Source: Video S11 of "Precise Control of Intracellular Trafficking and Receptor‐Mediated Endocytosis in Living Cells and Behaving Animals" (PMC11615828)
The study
The authors use inducible dimerization to link chosen vesicles to a chosen cytoskeleton in living cells, and test what this does to vesicle movement. Rapamycin makes FKBP and FRB bind each other; one is put on the vesicles and the other on the cytoskeleton.

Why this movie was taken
It is part of the tests of vesicle motility that does not depend on microtubules. COS7 cells were pretreated with nocodazole (3.3 µM, 2 h) to disassemble microtubules; rapamycin (100 nM) was then used to trigger dimerization. The time of addition within the movie is not stated in the caption. TGN38-mNeon-FKBP (green) marks post-Golgi vesicles; LifeAct-CFP-FRB (blue/cyan) marks actin filaments. Left: the cell in both colours, with a white box. Middle: enlarged image, green channel only. Right: enlarged trajectories, the tracked paths of vesicles. A clock is printed top right; one image every 2.5 s, 0 to 167.5 s. Scale bar 10 µm (left panel).

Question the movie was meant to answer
After microtubule disassembly, how do TGN38-labelled vesicles move, and does inducing their dimerization with LifeAct-labelled actin filaments affect that movement?

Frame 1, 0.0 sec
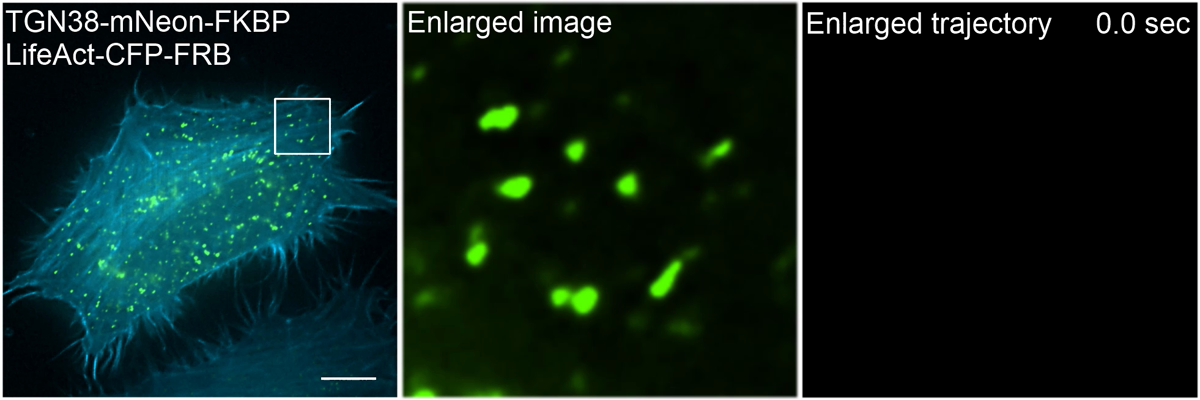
With its microtubules taken apart by nocodazole, this COS7 cell must move its post-Golgi cargo without long-range tracks, leaving actin as the main filament system for motility. TGN38 is a membrane protein that normally cycles between the trans-Golgi network, the cell surface and endosomes, on carriers that kinesin and dynein haul along microtubules. Here TGN38-mNeon-FKBP marks many separate puncta spread from the cell centre to the margin, with no single compact Golgi ribbon. In other cells nocodazole scatters the Golgi into ministacks, so some larger puncta may be Golgi fragments rather than vesicles. In the boxed peripheral region, some are compact while others are elongated or paired, perhaps short tubules or carriers lying together.

LifeAct-CFP-FRB shows that the actin network survives, as long bundles across the cell body and thin protrusions around the edge. Microtubules are unlabelled, so their loss is taken from the treatment.

Rapamycin would clamp FKBP on the vesicles to FRB on actin. That could tether vesicles and suppress residual wandering, or make them move with flowing actin. A single frame cannot reveal motion or whether the link has formed, and no trajectories are drawn yet.

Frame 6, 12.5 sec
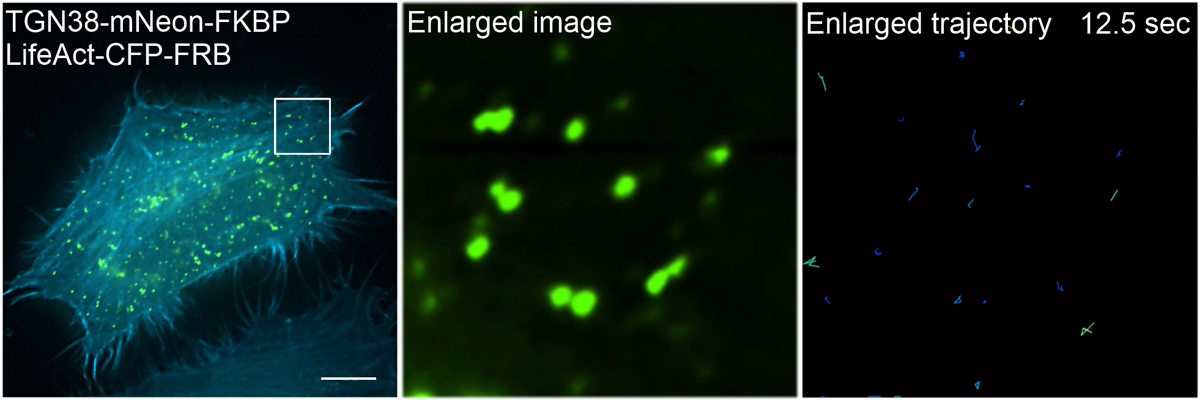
Without microtubules, the TGN38 carriers stay close to home: over 12.5 s they jitter and drift only a fraction of a micrometre, and their first tracks are short, often doubling back. Motor-driven carriers on intact microtubules commonly cover several micrometres in that time, so this fits the loss of long-range hauling. One compact carrier near the top of the boxed region creeps about half a micrometre toward the cell edge, while most bright neighbours barely shift. The longest zigzags belong partly to faint puncta, which may be smaller and freer, or simply harder to track.

Two elongated structures change shape in place. One resolves into two touching bodies that swing around each other, and another gains a narrow waist. Each could be adjoining carriers shifting or a tubule constricting; neither pair has clearly separated.

The LifeAct-labelled bundles hold their arrangement. Confinement by the actin meshwork, or tethering to it, could explain the restricted motion, but with the rapamycin timing unknown, neither can be singled out.

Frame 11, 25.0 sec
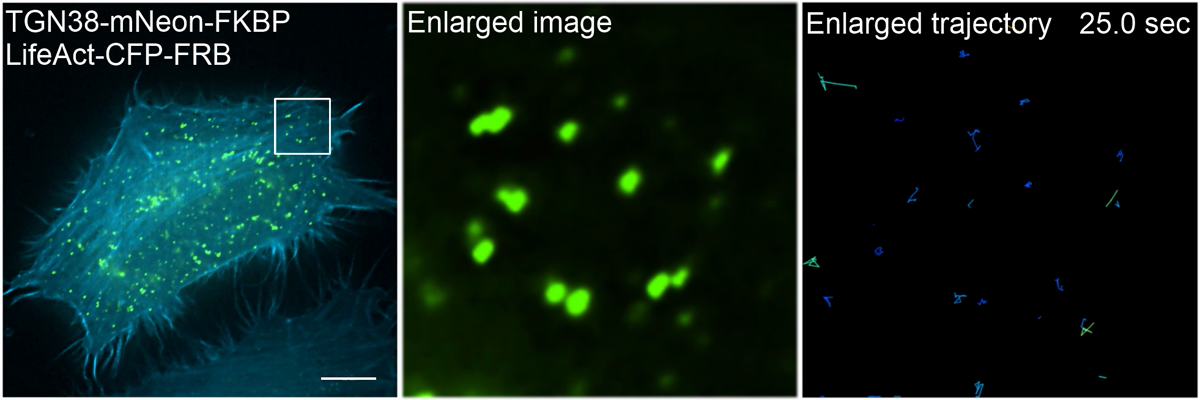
The TGN38 carriers remain caged without microtubules: after 25 s most tracks are still tight knots, adding reversals rather than distance. The compact carrier that had crept toward the edge drifts slightly back, so its earlier advance looks more like wandering than sustained transport.

The exception is one faint punctum near the inner upper corner of the boxed region, whose track gains a nearly straight step of just under 1 µm by 20 s and then stalls. A brief myosin pull, a short escape through a gap in the actin mesh, or a tracking mislink between dim puncta could explain it.

The paired bodies keep rocking against each other. The narrow-waisted pair almost parts around 20 s, then closes again, so no lasting fission is shown; adjoining or tethered carriers probably jostle together.

The LifeAct-labelled bundles stay in place, and the carriers show no shared drift or abrupt arrest that would mark rapamycin-induced coupling during this interval.

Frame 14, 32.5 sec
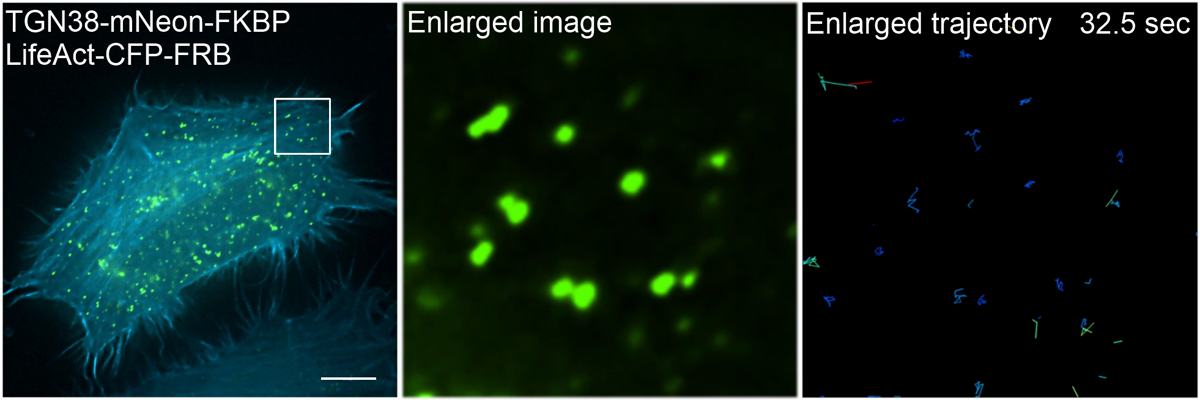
The TGN38 carriers stay caged: the compact bodies shift by about 0.1 µm or so over 7.5 s, and their tracks mostly retrace the same knots. With long-range hauling gone, this looks like thermal jostling inside a crowded actin meshwork, or movement on a short tether.

One pair, in the part of the boxed region deeper in the cell but nearer the outer side, now shows a clear gap by 27.5 s and keeps it through 32.5 s. The smaller partner has moved off by only about 0.1 µm, so this could be fission of a thin neck or two neighbours drifting apart. The other pairs open and close again, which favours loose contact.

The faint punctum that made the earlier straight step gains a differently coloured segment of about 0.6 µm at 30 s. It comes in and out of view, so a mislink is as likely as a second burst.

The LifeAct-labelled bundles hold still, and the carriers show no common change in motion that would reveal rapamycin coupling.

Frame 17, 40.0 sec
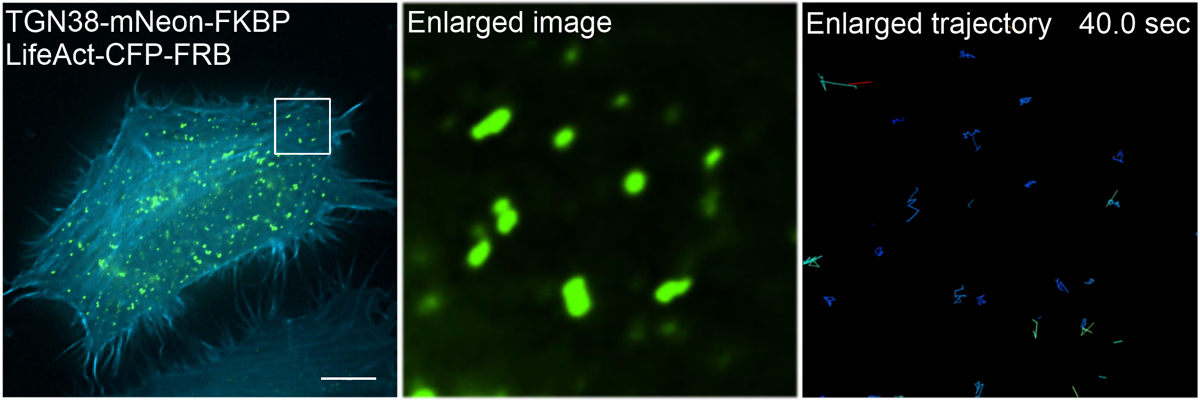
The TGN38 carriers keep jostling locally, and the clearest movement is now rotation rather than travel. The pair deeper in the cell, near the middle of the boxed region, swings through roughly 60° in 7.5 s while its bodies draw together into one blunt mass, its centre moving only a few tenths of a micrometre. Two bodies held by contact or a shared tether could pivot this way in the actin mesh. Fusion is possible, but overlap below the resolution limit would look the same.

The pair that had parted near the outer side closes its gap by 40 s, so the earlier separation was not lasting fission; loose neighbours or a thin, unresolved neck fit better. The third pair also turns but keeps its waist.

Single carriers barely shift and the plotted paths hardly grow, although tracking may drop bodies that merge. LifeAct-labelled bundles hold still, with no shared change in carrier motion to reveal rapamycin coupling.

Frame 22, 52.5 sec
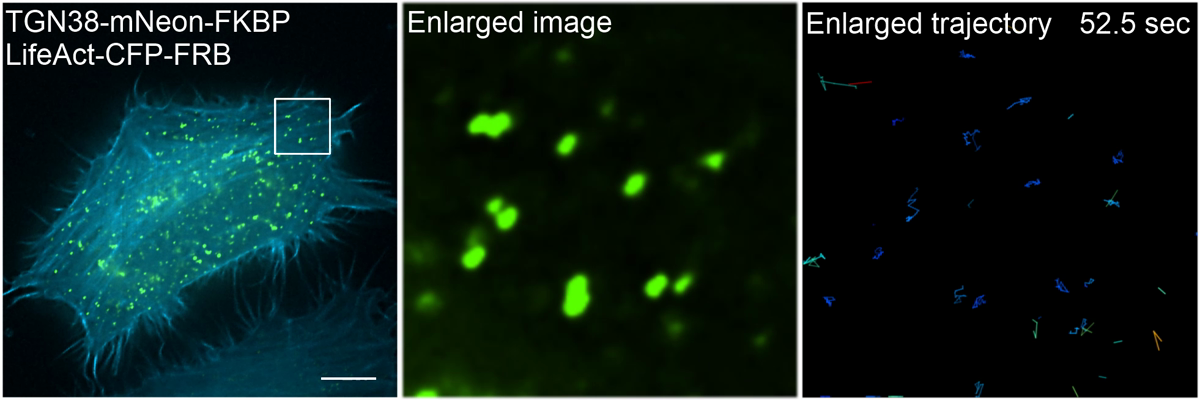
The TGN38 carriers remain confined without microtubules, and their clusters keep rearranging while hardly travelling. The pair near the middle of the boxed region, which had drawn into one blunt mass, stretches out and regains a waist by 45-50 s. This argues against the completed fusion I left open: two bodies overlapping, or one flexible organelle, fits better. The pair nearer the outer side parts again by 42.5 s and stays resolved for 10 s, longer than before, but the partners remain within about 0.7 µm, centre to centre. Fission is possible, though its earlier reclosure favours loosely held neighbours. The upper pair keeps turning and its waist deepens.

Single bright carriers only jitter. One new, faint track near the lower outer corner jumps about 0.5 µm and doubles back, which suggests a freer small vesicle or a tracking mislink, not directed transport. LifeAct-labelled bundles stay put, and the carriers neither freeze nor drift together, so rapamycin coupling still cannot be recognised from their motion.

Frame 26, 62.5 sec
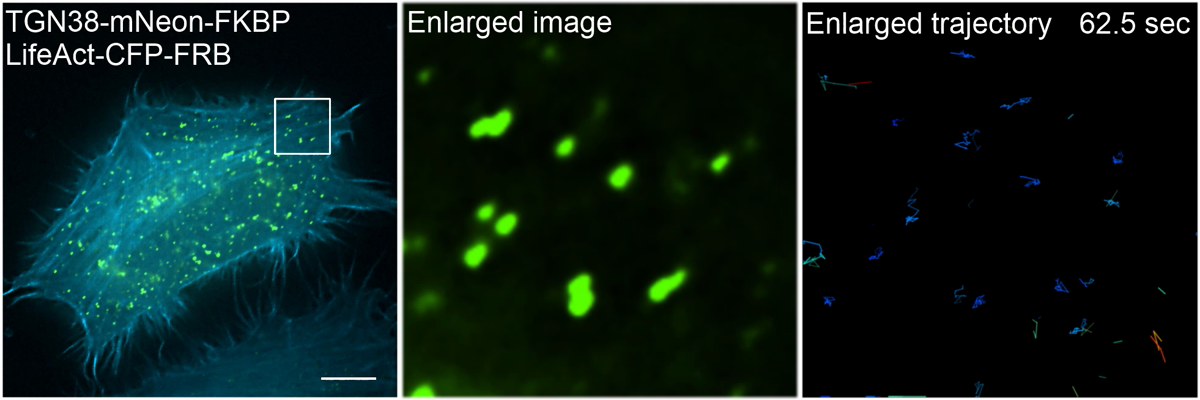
The TGN38 carriers keep moving within small territories, and the actin-rich cytoplasm seems to let neighbours meet and part without carrying them away. The pair nearer the outer side, separate for more than 10 s, rejoins by 57.5 s and stays bridged through 62.5 s, so its long separation was not lasting fission. A smaller pair toward the inner side does the opposite: its bodies touch at 57.5 s, then show a clear gap, about 0.6 µm centre to centre. Loose neighbours, or bodies joined by a thin unresolved neck, fit both.

One compact single carrier slides about 0.4 µm between 55 and 60 s, then stops. Its neighbours do not follow, so local release from a cage or a brief actin-based pull is likelier than bulk flow. The faint track near the lower outer corner adds another back-and-forth jump, still perhaps a mislink.

LifeAct-labelled bundles hold their layout, and the carriers show no collective slowing or drift that would reveal rapamycin coupling.

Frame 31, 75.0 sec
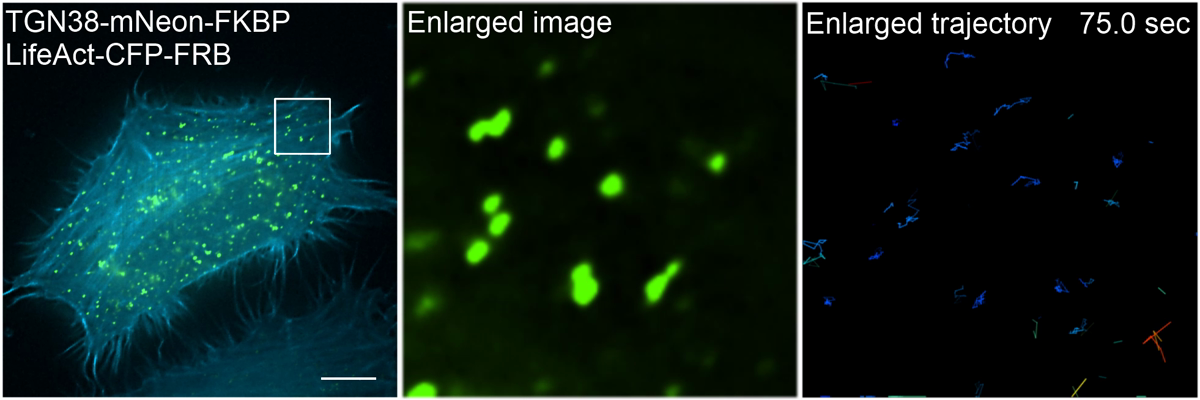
The TGN38 carriers still turn and jostle in place, as expected when no microtubules are available to haul them. The loose pair toward the inner side swings about 40°, mostly by 70 s, while its bodies stay 0.5-0.6 µm apart and a third neighbour hardly moves. This local pivoting could come from a shared tether, a thin unresolved link or chance jostling in the actin mesh.

The pair nearer the outer side is a tapered rod at 67.5 s, then gains a narrow neck with a small terminal bulb by 72.5-75 s. A tubule may be constricting, but the ends remain joined and this cluster has reclosed before.

One compact carrier creeps about 0.3 µm inward after 70 s; another had already made its shift and partly turned back, which argues against shared actin flow. Faint punctum tracks near the lower outer corner add steps of roughly 0.5-1 µm, with mislinks still possible.

The drawn tracks now fade as they age, so they record recent wandering and no longer the whole history. LifeAct bundles stay put, and no collective change reveals rapamycin coupling.

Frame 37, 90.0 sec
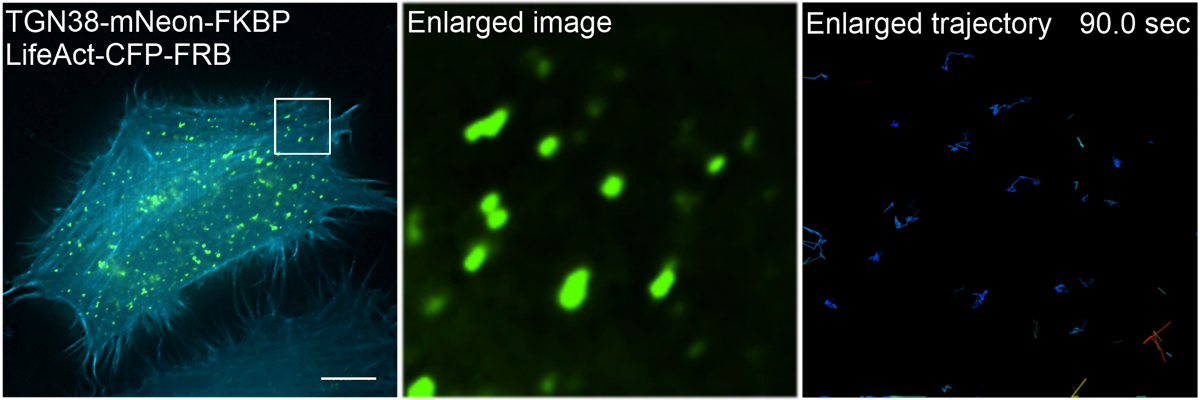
The TGN38 carriers keep changing shape and contacts within their small territories, and the possible constriction I raised on the outer side does not end in a visible split. That tapered rod keeps its narrow neck and small terminal bulb until 77.5 s, loses the neck by 80 s, then shortens to a compact body with a faint tip by 90 s. A tubule drawing back into its parent body would look like this, but so would a tip or small neighbour tilting out of focus; no detached bulb is seen.

The loose inner pair touches, parts clearly by 82.5 s and meets again from 87.5 s, another sign of reversible contact. The central cluster turns and blends into one smooth pear, as it nearly did before, so fusion remains unproven.

Single carriers wander 0.1-0.2 µm without a shared direction, and the LifeAct bundles hold their layout. Nocodazole-treated cargo is still locally mobile, with no change that marks rapamycin coupling.

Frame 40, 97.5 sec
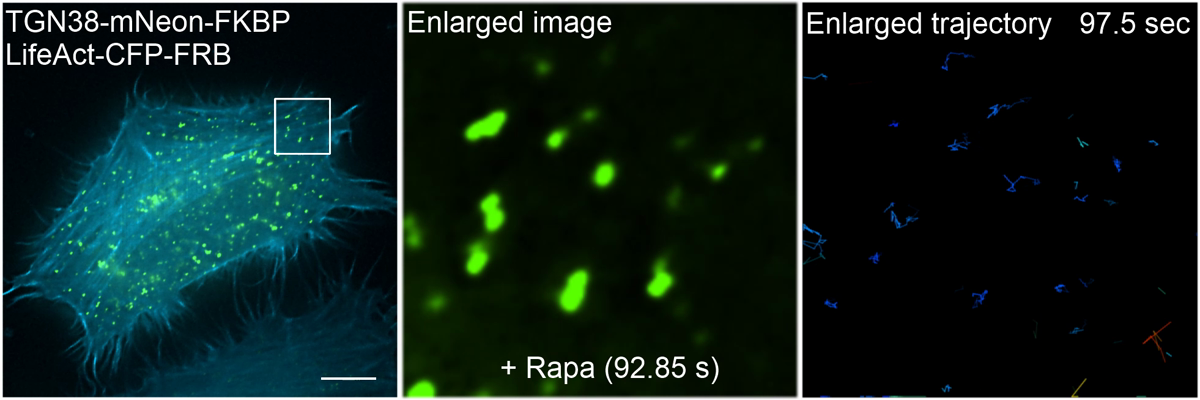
Rapamycin is added at 92.85 s by the movie's own label, and in the 4.65 s since then the TGN38 carriers keep jostling much as before. In other FKBP-FRB systems, recruitment typically takes seconds to tens of seconds, because the drug must enter the cell and bind both partners, so coupling to LifeAct on actin may be only beginning. Everything up to 92.5 s is therefore the baseline without rapamycin: the drug-induced tether I had left open cannot explain that confinement, which more likely reflects microtubule loss together with crowding or native contacts with actin.

The compact carrier near the middle of the boxed region drifts about 0.3 µm inward and toward the nearby cell margin around and after addition, no farther than single carriers moved earlier. The shortened body on the outer side extends its tip again at 92.5 s, then the tip dims and bends while staying in contact, which weakens the idea of a completed tubule withdrawal. The central pear regains a slight waist, again arguing against fusion. LifeAct bundles hold their layout, with no shared arrest or drift yet, and no carrier has clearly gained LifeAct.

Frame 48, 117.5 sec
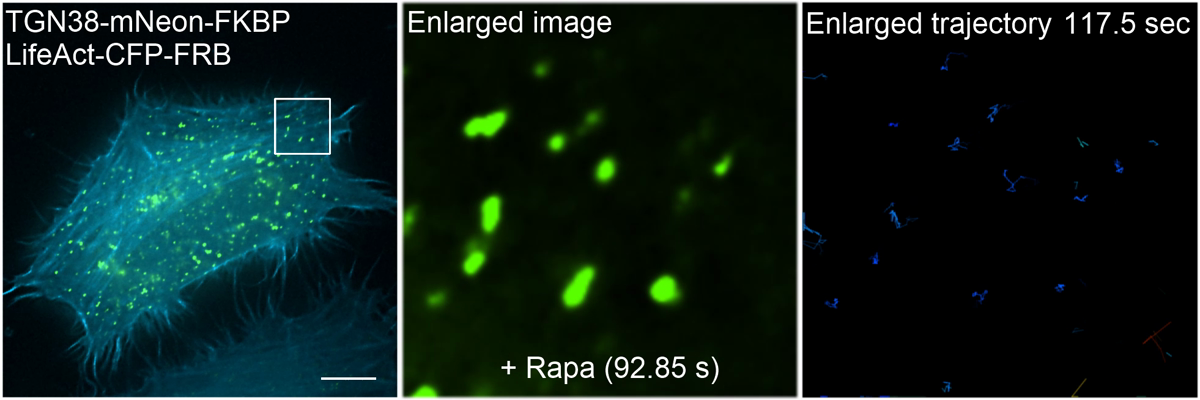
The TGN38 carriers are starting to quieten as rapamycin has time to bridge FKBP on their membranes to FRB on LifeAct, and the first carriers begin to gain LifeAct signal. Most single carriers already take shorter steps within 10-20 s of addition. The clusters still rearrange until about 107.5 s: the loose inner pair nearly parts at 105 s, then closes into one rod, and the faint tip on the outer body swings around to the opposite side. From about 110 s that tip folds into a compact mass, the inner rod mainly narrows and tilts, and single carriers shift by only about 0.1 µm or less.

LifeAct-CFP-FRB brightens on a few carriers from about 110 s, clearly on roughly one in ten across the cell by 117.5 s. The mNeon signal does not rise with it, so bleed-through is unlikely. A lag of about 20 s fits FRB being drawn to FKBP, though actin gathering on the membranes would look similar. The motion falls while most carriers show little LifeAct gain, so perhaps a few links suffice, or something else also slows them.

Some carriers were equally still before the drug, so chance remains possible. The LifeAct bundles keep their layout and almost all their contrast.

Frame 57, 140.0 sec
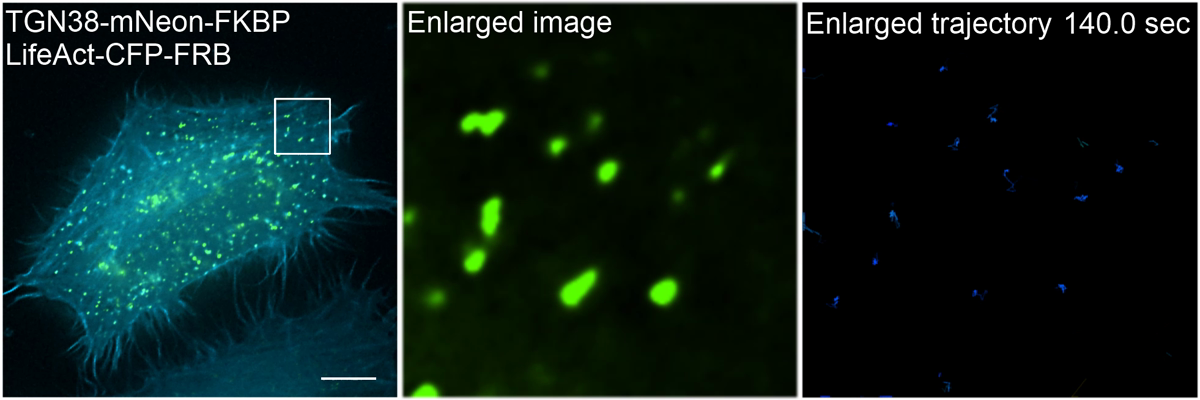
The TGN38 carriers now visibly acquire the actin probe: LifeAct-CFP-FRB gathers on about half of them across the cell by 140 s, as expected if rapamycin is joining FKBP on the membranes to FRB. Over the same 22.5 s the LifeAct bundles of the cell body keep their places but lose roughly a fifth of their contrast. LifeAct binds filaments with only micromolar affinity (PMC7717565), so part of the probe is probably leaving actin for carriers; bleaching, a focus change or real actin loss could add to the dimming.

The carriers are quieter too. Most singles in the boxed region end within about 0.15 µm of where they began, and the clusters neither part nor swing widely. The central pear tilts only about 10-15°, whereas a pair there turned roughly 60° in 7.5 s before the drug. Several links per carrier would resist both drift and pivoting.

The LifeAct gain is uneven. The outer body and the small inner carrier gain strongly, the central pear and upper pair little, yet all are quiet, so a bright LifeAct coat is not required for stillness. Some flexibility remains: the outer body keeps a small corner until 132.5 s, then rounds into an oval by 135 s, and the upper pair deepens its waist. No shared drift appears, which favours restraint over actin-driven transport.

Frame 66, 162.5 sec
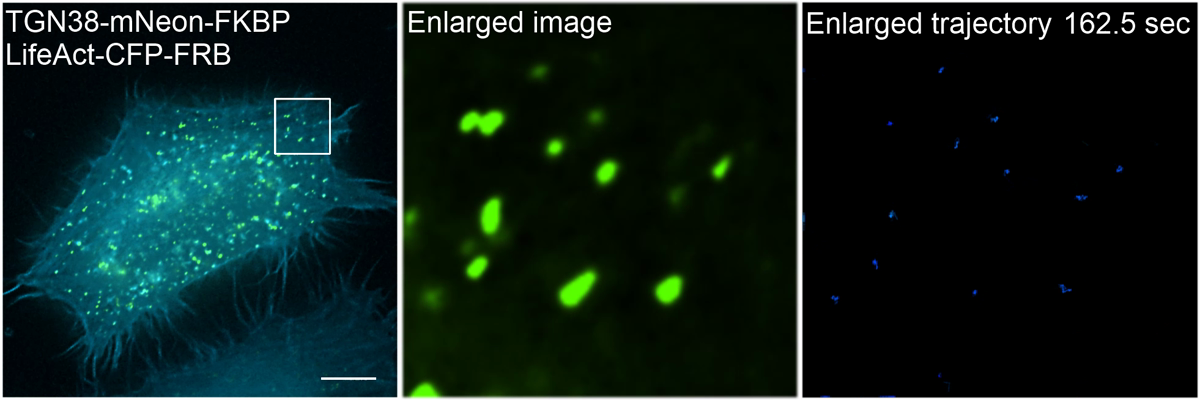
About 70 s after rapamycin, the TGN38 carriers stay quiet and the LifeAct gain on them has levelled off: by about 150 s a little over half carry clearly more LifeAct than before the drug, and hardly any join them afterwards. The recruitment may have used up the accessible partners on those membranes. The bundles go on dimming after the gain stops, so probe moving onto carriers is probably not the whole reason; bleaching, focus or actin loss may contribute.

The quiet has lasted about 50 s, whereas before the drug the clusters kept parting, rejoining or swinging. Here the central pear and inner rod hardly turn, and the upper pair keeps its waist without separating.

Capture does not make the cargo rigid. The outer oval shifts and tilts by about 0.15 µm by 147.5 s, and a small inner carrier slides a similar distance between 150 and 155 s; both then stay near their new positions. These are the two most strongly LifeAct-coated carriers in the boxed region, so a dense coat still leaves slack, perhaps in LifeAct's weak hold on filaments or in the local mesh.

Most tracks are now tight dots, and because they fade over about a minute they mainly reflect motion since the drug. No shared drift appears, so actin acts, if anything, as an anchor and not a conveyor.

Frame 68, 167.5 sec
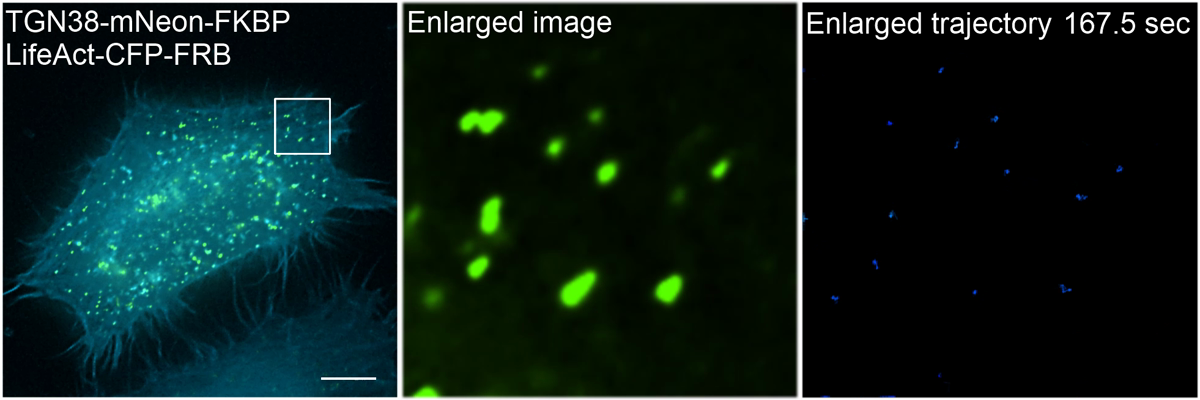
The TGN38 carriers end the movie held in place and, in more than half of cases, visibly coated with LifeAct, consistent with FKBP-FRB links restraining them. Over these last 5 s, single carriers in the boxed region shift by no more than about 0.1 µm, and the central pear and outer oval keep their orientation. The inner rod slowly gains a shallow waist but stays joined, so two adjoining bodies, or one flexible membrane, can still bend. The LifeAct bundles keep their layout but stand out far less than before the drug.

Taken together, carriers without microtubules first wandered and pivoted locally, with little sustained travel. Their steps shortened within 10-20 s of rapamycin, the clusters settled from about 110 s, and steps ended at roughly a third of their former size. Most of the LifeAct gain came later, from about 115 to 145 s. The better-supported reading is that dimerization suppresses this residual, microtubule-independent motion and does not drive transport.

The recruitment makes binding visible, but not what holds the carriers. LifeAct that has left the bundles may tie a carrier to nearby fine actin, or may merely coat it. A spontaneous decline is less likely, since TGN38 carriers in the study's nocodazole-only movie show no slowing over 120 s, though that is a different cell without LifeAct-FRB.

